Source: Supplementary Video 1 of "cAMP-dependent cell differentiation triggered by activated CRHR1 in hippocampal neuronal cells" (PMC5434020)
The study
The authors use HT22-CRHR1 cells, a mouse hippocampal neuronal cell line (HT22) stably expressing cMyc-tagged corticotropin-releasing hormone receptor 1 (CRHR1). They ask how activating this receptor affects cell shape and growth, and which signalling molecules are involved. In still images they score shape as the length of the longest neurite (cell process) divided by the diameter of the soma (cell body).

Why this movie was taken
It is the basal condition, with no hormone added, for comparison with companion movies of cells given 100 nM CRH or 100 nM UCN1 at time 0. It is a single-panel, greyscale, transmitted-light time lapse of living cells in culture. There is no fluorescent marker; brightness only reflects optical contrast. The file has 61 frames of 720 by 720 pixels. Frame interval, total duration, scale and the exact medium (including serum) are not stated for this movie, and no clock or scale bar is visible in the first and last frames.

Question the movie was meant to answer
How do the shape, processes, position and number of unstimulated HT22-CRHR1 cells behave over the recording?

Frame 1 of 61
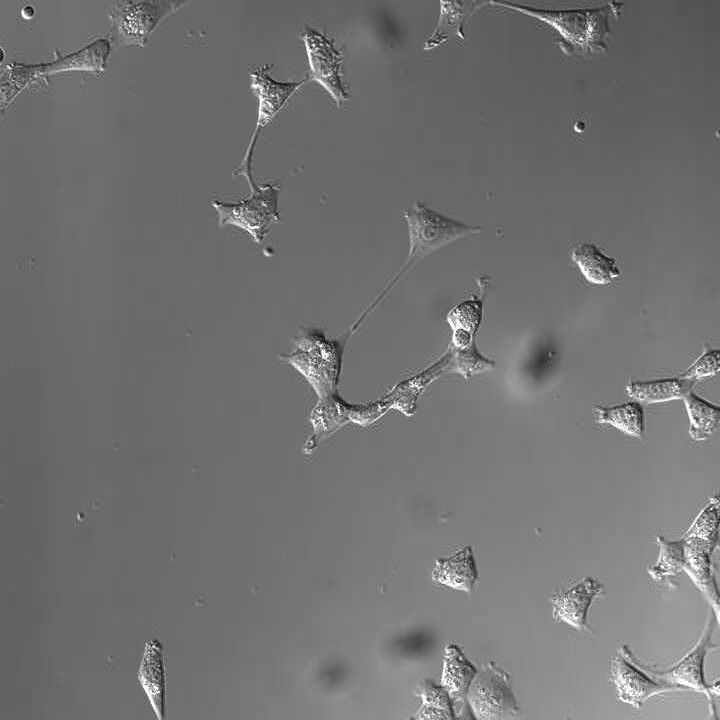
These HT22 cells, an immortalized, proliferating mouse hippocampal line, stably carry CRHR1, a class B G-protein-coupled receptor for the stress peptides CRH and UCN1. In other work, the ligand-bound receptor couples mainly to Gs and raises cAMP, which can act through PKA and other effectors on the cytoskeleton, and it also activates ERK1/2. Here no hormone is added, so the movie asks what actin-driven protrusion, microtubule-supported processes, adhesion and the cell cycle do by themselves, with whatever low receptor activity exists without added ligand.

The population starts sparse and attached, with much free substrate between isolated cells and small chains. Most cells are compact and polygonal or spindle-shaped, with short, pointed corners and ruffled or spiky edges that suggest actin-rich protrusions, though one frame cannot show which are advancing. Shape already varies before any stimulus: a flat, well-spread triangular cell, its nucleus visible, extends one long, thin process to a neighbouring cluster, and other cells are joined by slender bridges. These may be neurites, trailing tails left by migration, or remnants of division. A few long processes are therefore part of the baseline, and only their growth or retraction over time can be compared with the hormone-treated cells.

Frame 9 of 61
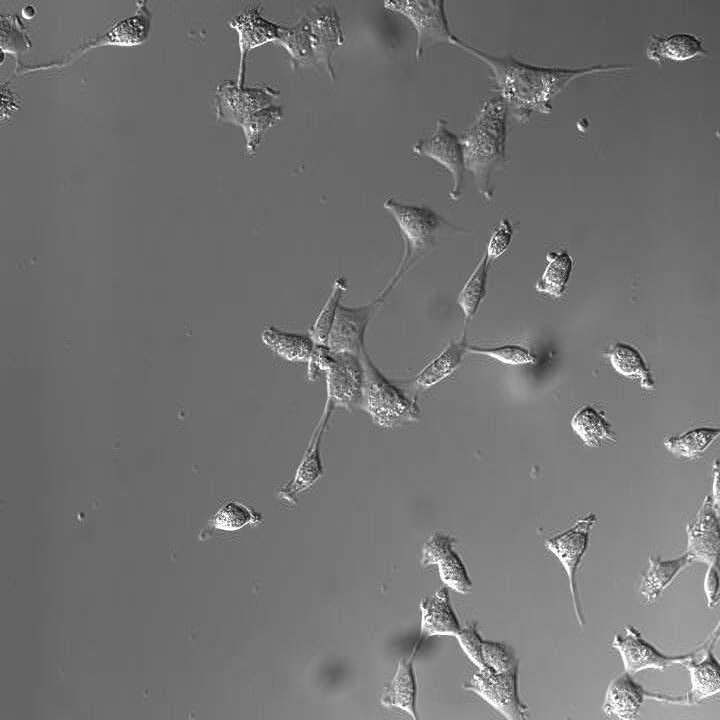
The unstimulated cells are cycling and migrating, so both shape and number change without added hormone. In the branch of the central chain, a cell rounds up, as cells do when they loosen adhesions and stiffen their cortex for mitosis, then is replaced by two small adjoining cells that respread and elongate. Other cells round up and pairs follow in the upper chain and lower group, so division explains at least part of the rising count. A new pair on bare substrate higher up may instead have settled from the medium.

Between rounds, cells crawl. The lone spindle cell travels several cell lengths, and the lower-right compact cell gains a long process as its body advances while the tip stays put, favouring a trailing tail over neurite outgrowth. A thread between two right-hand cells appears as they separate and is soon gone, leaving both compact. The flat triangular cell's process persists but shortens, so length here probably reflects traction and adhesion more than stable differentiation.

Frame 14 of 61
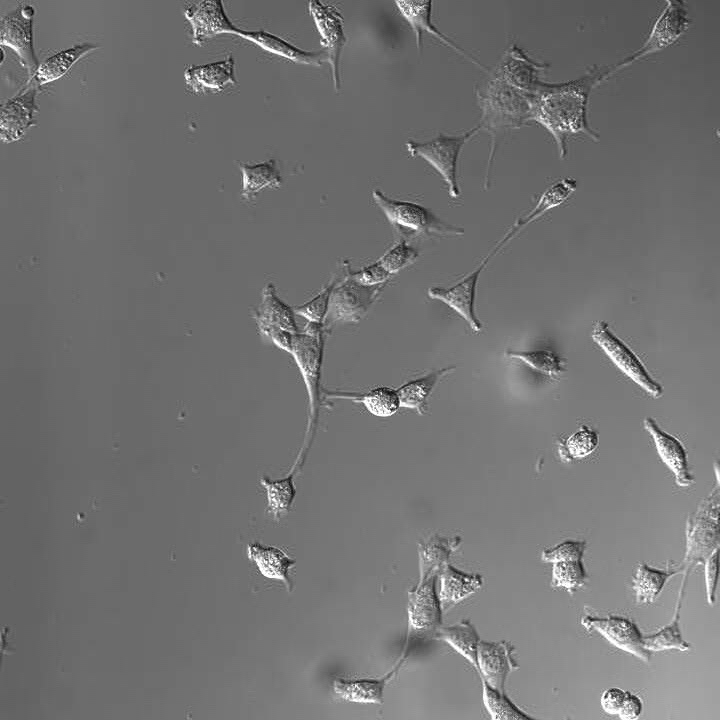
Processes here are remodelled by both crawling and division. The lower-right cell that had gained a long trailing process pulls it in, rounds up, then splits into two daughters that respread as compact cells, so entry into mitosis erases a long process without any hormone. Another round cell nearby becomes a doublet, but the lone lower-left cell rounds and flattens again with no second cell visible, so rounding alone is not proof of division.

In the central branch, two bodies move away from the cluster and draw out tethers anchored there, which again favours traction over outgrowth. One then rounds while still tethered, possibly entering mitosis. The spindle-shaped pair above likewise stretches its bridge as its members separate.

A compact cell on the right rounds, drifts out of focus and disappears as a rounded pair appears on the central chain, without a rounded precursor there. It probably detached, divided and resettled, though an unresolved local division remains possible.

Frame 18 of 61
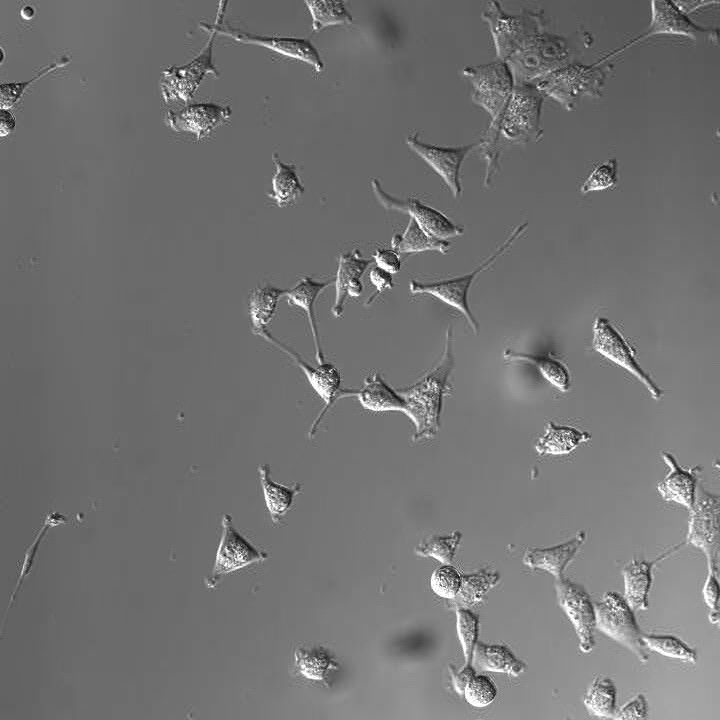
Division and crawling continue to reset cell shape without hormone, and one mitotic cell is dragged as it divides. The tethered round cell in the central branch was in mitosis, as suspected: it splits into two bodies that respread beside their neighbour while the tether remains. A flat cell in the chain above then rounds up and is replaced by a small doublet with a thin fibre still on the substrate, probably a retraction fibre.

In the upper-right cluster, two cells divide almost together. A granular cell rounds in place, while its tethered neighbour rounds, leaves its spot and, about two cell diameters along the tether, is replaced within one frame by a pair at the cluster's edge. Those two spheres give four cells, which respread around a thin, flat cell showing two nuclei and no border between them. The tether probably reeled the rounded cell in once mitosis had loosened its adhesion.

Elsewhere, tension outlasts attachment. The stretched pair finally separates, leaving one compact cell and one that keeps a tapering process, so a long "neurite" can be the remnant of a broken bridge. The compact cell below the central chain also loses its long tether. The lone lower-left cell rounds again and flattens into a triangle, still single, so its rounding probably reflects changing adhesion or contractility.

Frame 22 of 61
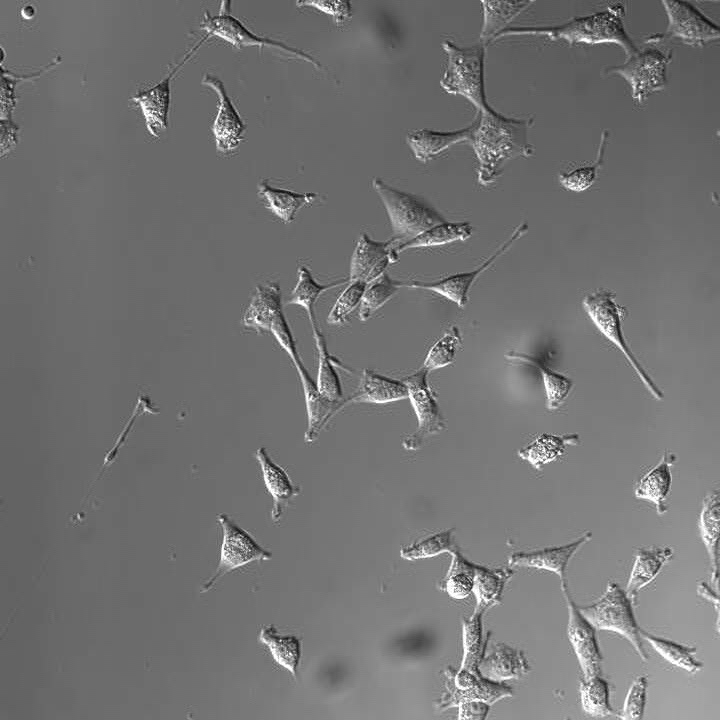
Without hormone, dividing cells respread quickly while crawling pulls clusters apart, so processes again lengthen by body movement. The doublet in the upper central chain flattens within one frame into adjoining spread cells, supporting the earlier reading of division. Two round cells in the lower group turn lobed or paired and then respread, probably through cytokinesis, though crowding hides a clear daughter count.

The flat upper-right sheet thins, opens a gap and then separates; its broad cell narrows, drawing out a long process still anchored at the other half, so cell–cell adhesion there is yielding to traction. On the right, an isolated cell lengthens its process as its body advances from a fixed tip, another trailing tail. A nearby compact cell loses one process and soon has another pointing the opposite way, suggesting repolarization. Below the chain, the large triangular cell resolves into two bodies without rounding; it was probably two overlapping cells.

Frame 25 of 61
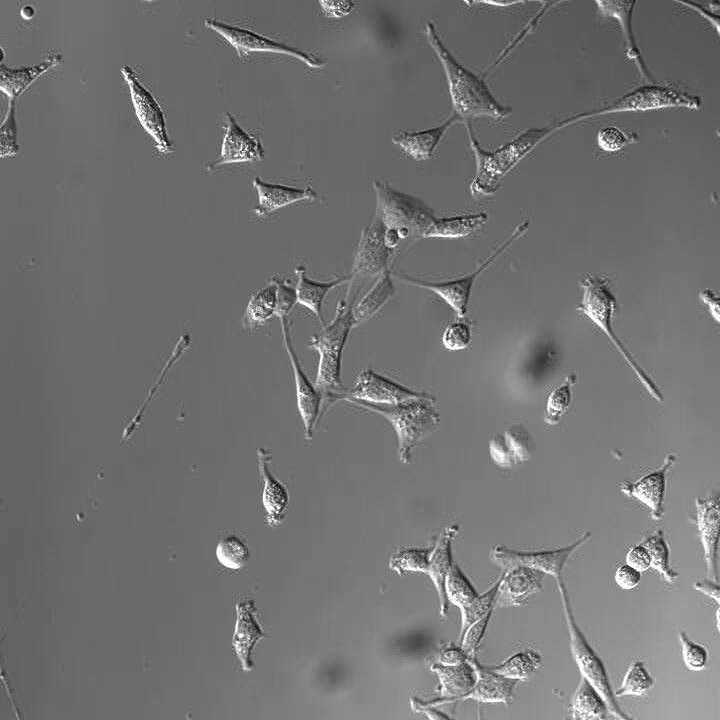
Mitotic rounding again dismantles established shapes without hormone. The broad, flat cell in the lower-right group narrows, releases its neighbours, rounds against the compact cell above it and cleaves into two small daughters. Cortical tension and adhesion loss probably convert its spread form into a sphere before cytokinesis. The compact cell farther up, below the repolarizing one, also rounds, lifts out of focus and becomes a doublet, so weakly attached cells can divide while leaving the substrate; this makes the earlier detach–divide–resettle route more plausible. The lower-left triangular cell is round again but still single, so its fate stays open.

Contacts turn over too. The upper-left pair loses its thread, leaving separate spindle-shaped cells. In the upper-right group, two cells extend tips toward each other across a gap and end joined by a long bridge. This process began with protrusion, so trailing and stretching do not explain every long process. The small cell below instead retracts its process and rounds.

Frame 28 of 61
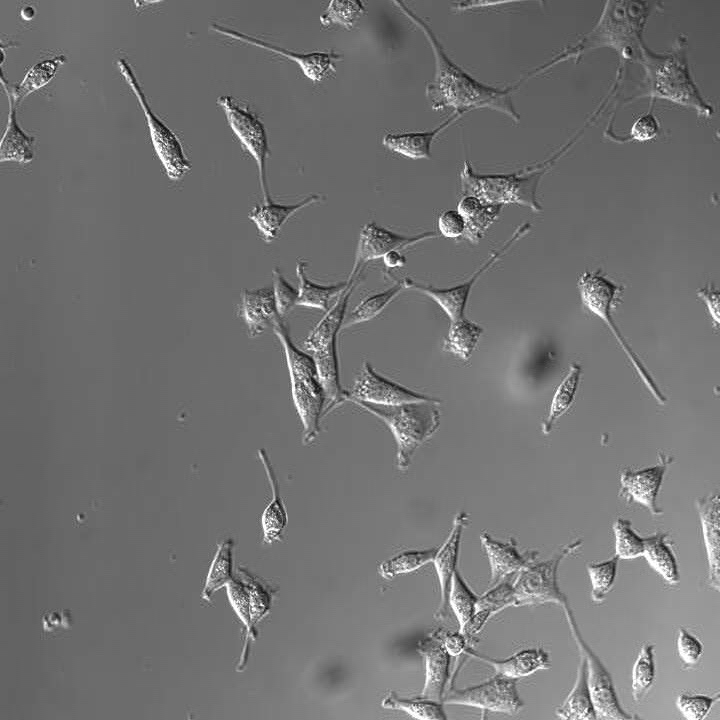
Unstimulated cells still move through rounding, cleavage and respreading, and the lower-left cell's fate is now clear. After several rounds of rounding and flattening as one cell, it cleaves into two daughters that respread against the spindle-shaped cell below. At the top of the central chain, the broad, flat cell narrows, rounds and becomes a doublet beside its upper-right neighbour, showing that mitosis also pulls well-spread cells out of cell–cell contacts. The small right-hand daughters respread, while the round cell beside the chain flattens with no second body visible. The floating doublet leaves view, and its fate is unknown.

Crawling supplies the long processes. Three isolated spindle cells advance from nearly fixed rear tips, leaving narrow tails, probably because rear adhesions release more slowly than the front pulls. In the upper left, one cell elongates onto its neighbour, then moves away and draws that contact into a tether: protrusion makes the link, and traction lengthens it.

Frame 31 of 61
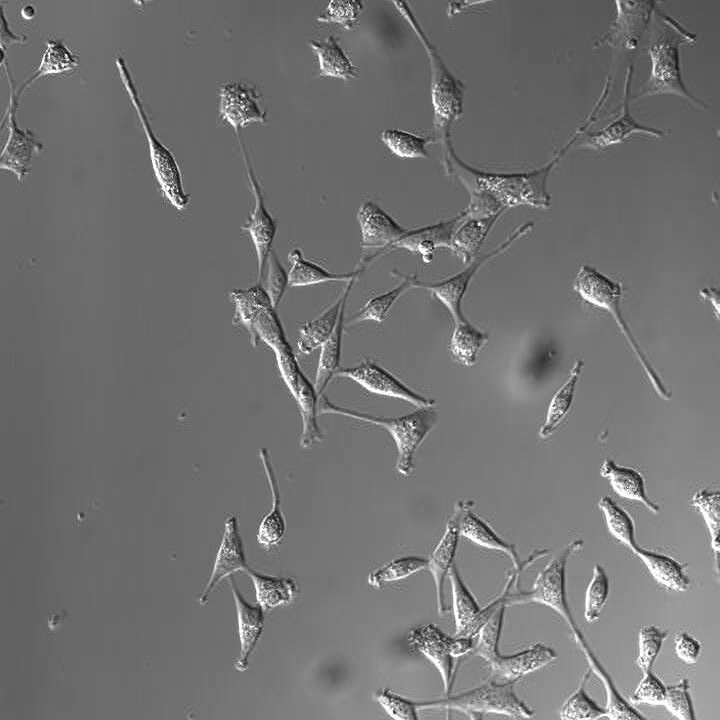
Long processes are ending here as often as they form, as expected if they depend on adhesion and traction. One of the tailed crawlers, near the top, loses its tail within one frame while its body barely moves, leaving a compact, spiky cell; the rear adhesion probably let go and contractility reeled the tail in. The upper-left spindle cell still advances from a fixed tip, lengthening its tail, whereas the right-hand tailed cell has nearly stalled and keeps its own.

In the upper right, two kinds of link fare differently. The process stretched earlier between the broad cell and its departing neighbour is lost, and the broad cell narrows at once and contacts the cell below instead. The bridge built by protrusion persists as a long process of that lower, granular cell, although the partner it met is moving away. In the tethered upper-left pair, the lower cell withdraws its side process and reaches the central cluster as its partner moves away, thinning the tether.

The doublet in the central chain flattens within one frame into adjoining cells, supporting division. The rounded upper-right cell respreads with several processes and no visible sister, while the lower-left daughters elongate and move apart.

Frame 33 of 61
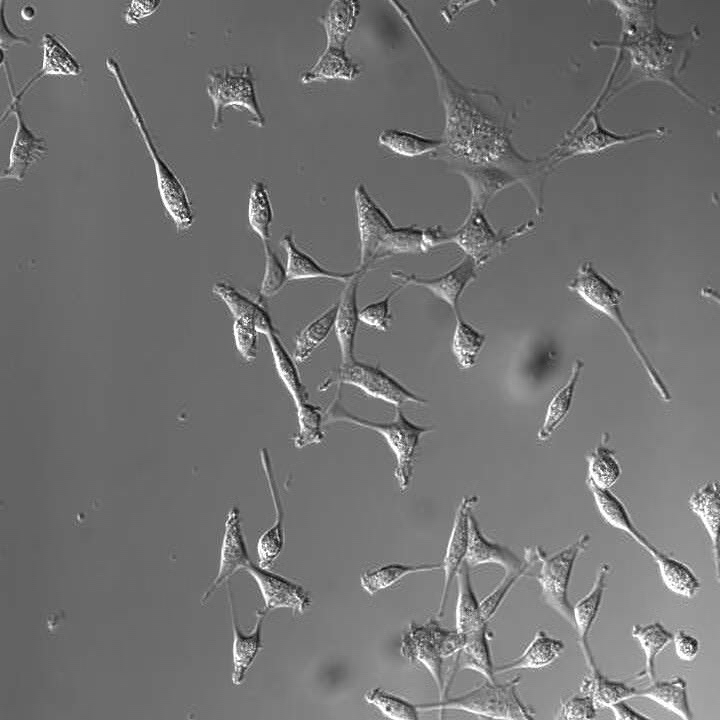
Cells are now meeting as well as parting, and process length follows the balance of contact, adhesion and traction. The upper-left tether is gone within one frame; its upper cell stays near its old place and spreads on short feet, while the lower one is left with a short link to the cluster. The tether probably snapped or released under tension. Elsewhere, two moving bodies draw contacts into new thin tethers, one in the lower group, one in the lower-left group.

On the right, the tailed cell near the bridged pair reaches it and loses its tail as it becomes compact; this could be retraction or early mitotic rounding. The pair's bridge lengthens as its members separate. At the top, two compact cells touch. In the upper right, the process-bearing cell and its granular neighbour come together end to end and in the next frame share one wide, flat outline with a single field of granules; close overlap and fusion look alike here. A body in the left chain resolves into two without a clear rounded stage, so overlap is likelier than division.

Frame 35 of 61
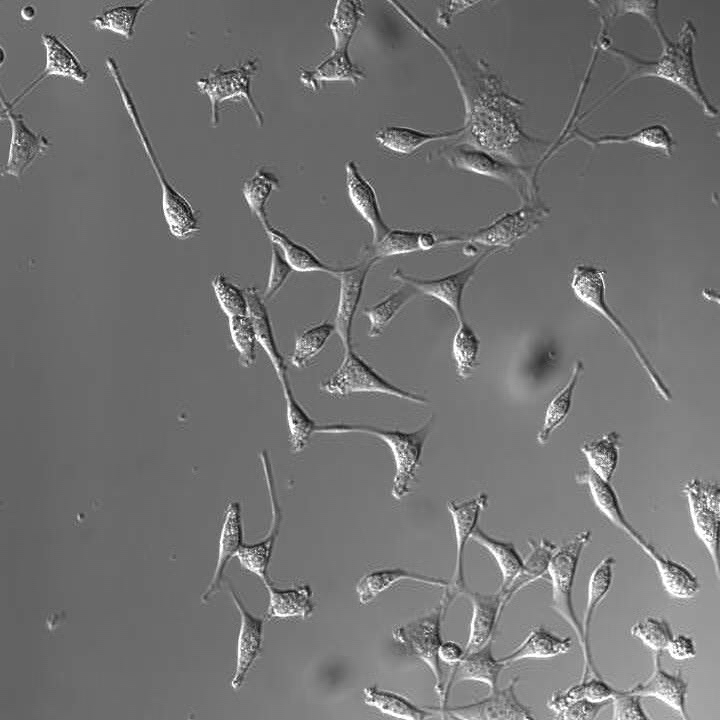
The cells are now mostly rearranging contacts under traction, with no clear cleavage. The clearest case is the cell in the upper right whose process pointed outward from the cluster: its body moves along to that tip, so the leading process shortens and a long tail forms behind, still anchored to the neighbouring fibres. Actomyosin contraction probably moves the soma along, so a process can change from leading to trailing without a net gain in outgrowth. Its large neighbour also moves away, leaving straight tethers.

Below the central chain, the link between two cells thins and parts, while the lower cell keeps a taut bridge to the left chain. In the lower group, spindle cells pull apart into a mesh of arched processes around bare substrate. A small, smooth sphere appears there, of uncertain origin: a rounded cell, bleb or fragment.

The tailless cell touching the bridged pair is now spread and ruffled, favouring retraction over mitotic entry.

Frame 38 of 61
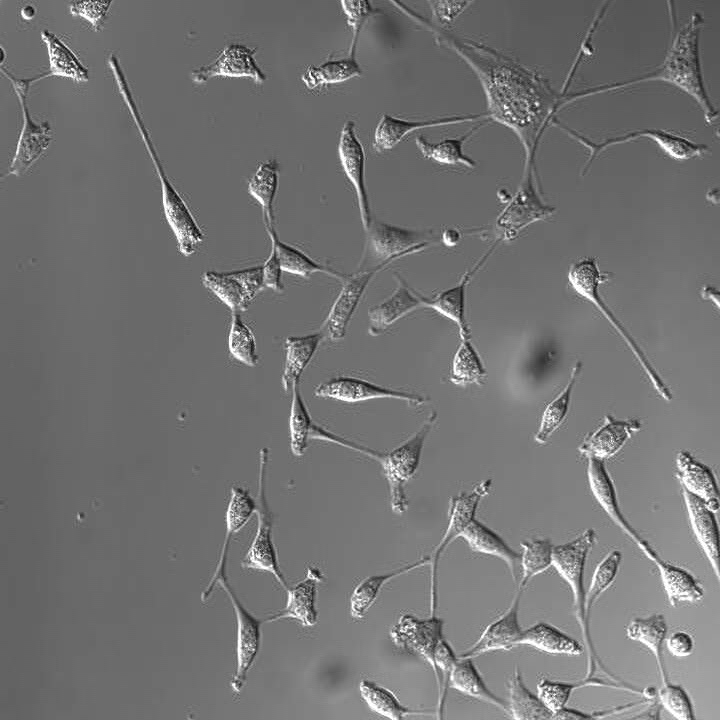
Contacts keep breaking and re-forming under traction, and a cell that loses one changes shape almost at once. Below the central chain, the triangular cell lets go of the cell above and becomes a spindle within one frame, keeping a tail at its old tip. In the left chain, a long process parts from the cell below and its owner shortens into a broad, ruffled body, probably by actomyosin recoil. The cell left behind soon meets another, which had moved down toward it, so lost links are quickly replaced.

In the upper right, the large flat cell moves away, stretching one neighbour's link into a long tether while that neighbour barely moves. A process can therefore lengthen because its partner crawls. A second neighbour is drawn out, then releases and becomes compact.

No cleavage is clear. One member of a lower-right doublet becomes a smooth sphere, which could be mitotic rounding or detachment. The earlier small sphere gives way to a flatter body, perhaps a respreading cell, though crowding obscures this.

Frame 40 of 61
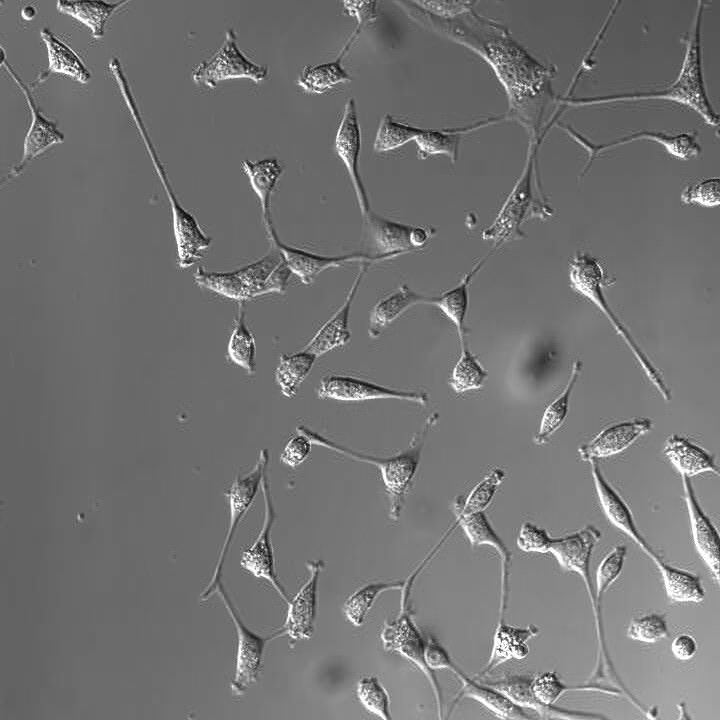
Lost anchorage again compacts cells, now with a long spindle collapsing fastest. In the left chain, the spindle cell releases the cell above and within one frame becomes a small, round body against the triangular cell's process tip. Recoil is likely, since rounding coincides with release, but mitotic entry is possible; no cleavage is visible. In the lower group, a compact cell lets go and moves onto its triangular neighbour, while the spindle cell beside it keeps a long process to the cell below, so links outlast the bodies around them. That lower cell and its neighbour become one crowded, blebbing-looking mass; overlap, division and cell stress cannot be separated.

In the central chain, the flat cell's side process shortens, carrying its attached sphere toward the soma, which indicates true retraction. A body nearby moves off, drawing its contact into a thin tether. The lower-right smooth sphere remains single, while its former partner loses its process and becomes compact.

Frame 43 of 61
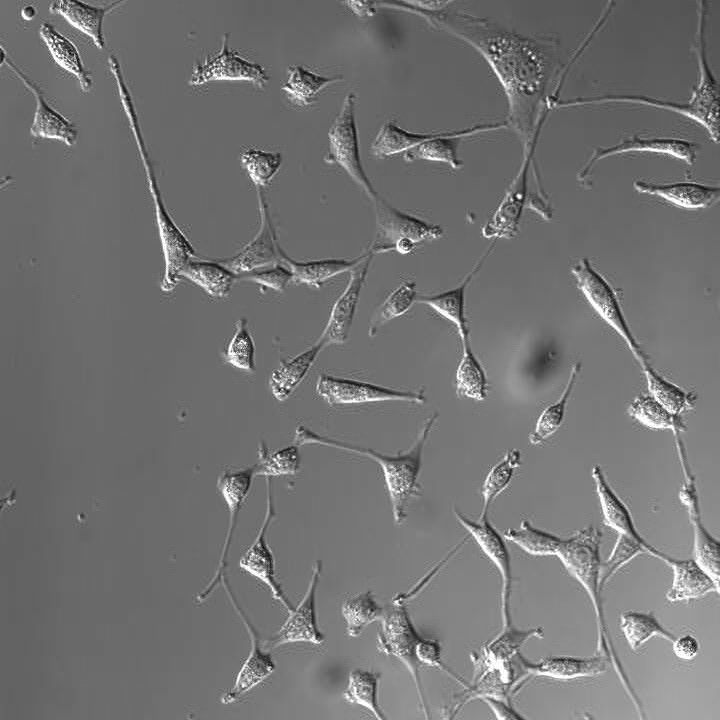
Rounding here mostly reports adhesion and contractility, since two cells round and respread without dividing. The collapsed cell in the left chain stretches out again as one body between two neighbours, which supports my recoil reading over mitotic entry. In the lower-right group, a spindle cell becomes a sphere within one frame beside a neighbour, then respreads against it with no third body visible. That neighbour crawls away from the cell below, drawing a beaded tether, and meets the tip of the isolated tailed cell. The tailed cell's soma is moving into its own process while the old body end stays put, so its trailing process now leads.

The persistent smooth sphere is still single, making routine mitosis less likely. Its compact neighbour protrudes a short process onto it. In the central chain, the lower cell loses its tether, while the flat cell region above resolves into more bodies without visible rounding, probably by separation of overlapping cells.

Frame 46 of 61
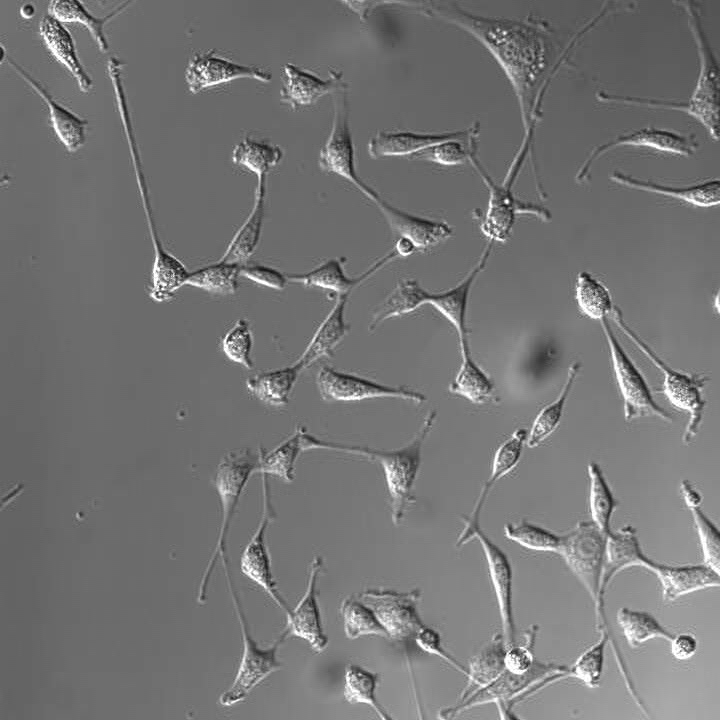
Released processes have different fates here, so anchorage alone does not set their length. In the upper right, the bridge to the large flat cell's strand lets go, yet its owner keeps a straight, blunt-ended process that shortens only partly; microtubules probably resist the contractile pull. In the lower group, the long diagonal process frees its tip and is then reeled in to a stub within one frame; the stub lines up with the small upper spindle cell, its probable owner. The lower spindle keeps its own separate process to the cell below, and its soma slides along it. The cell the diagonal process had touched spreads into a broad, ruffled body.

On the right, the beaded tether breaks, leaving its bead at the lower cell's tip. The tailed cell compacts at its old body end instead of continuing along its process. Near the top, the spiky cell polarizes, its body shifting away from a new tail.

The large flat cell that arose where two outlines merged now appears to contain two nuclei inside one border, so fusion remains as possible as lasting overlap. The blebbing-looking mass now shows a bright sphere over flat neighbours; mitosis, detachment and death remain possible. No cleavage is clear.

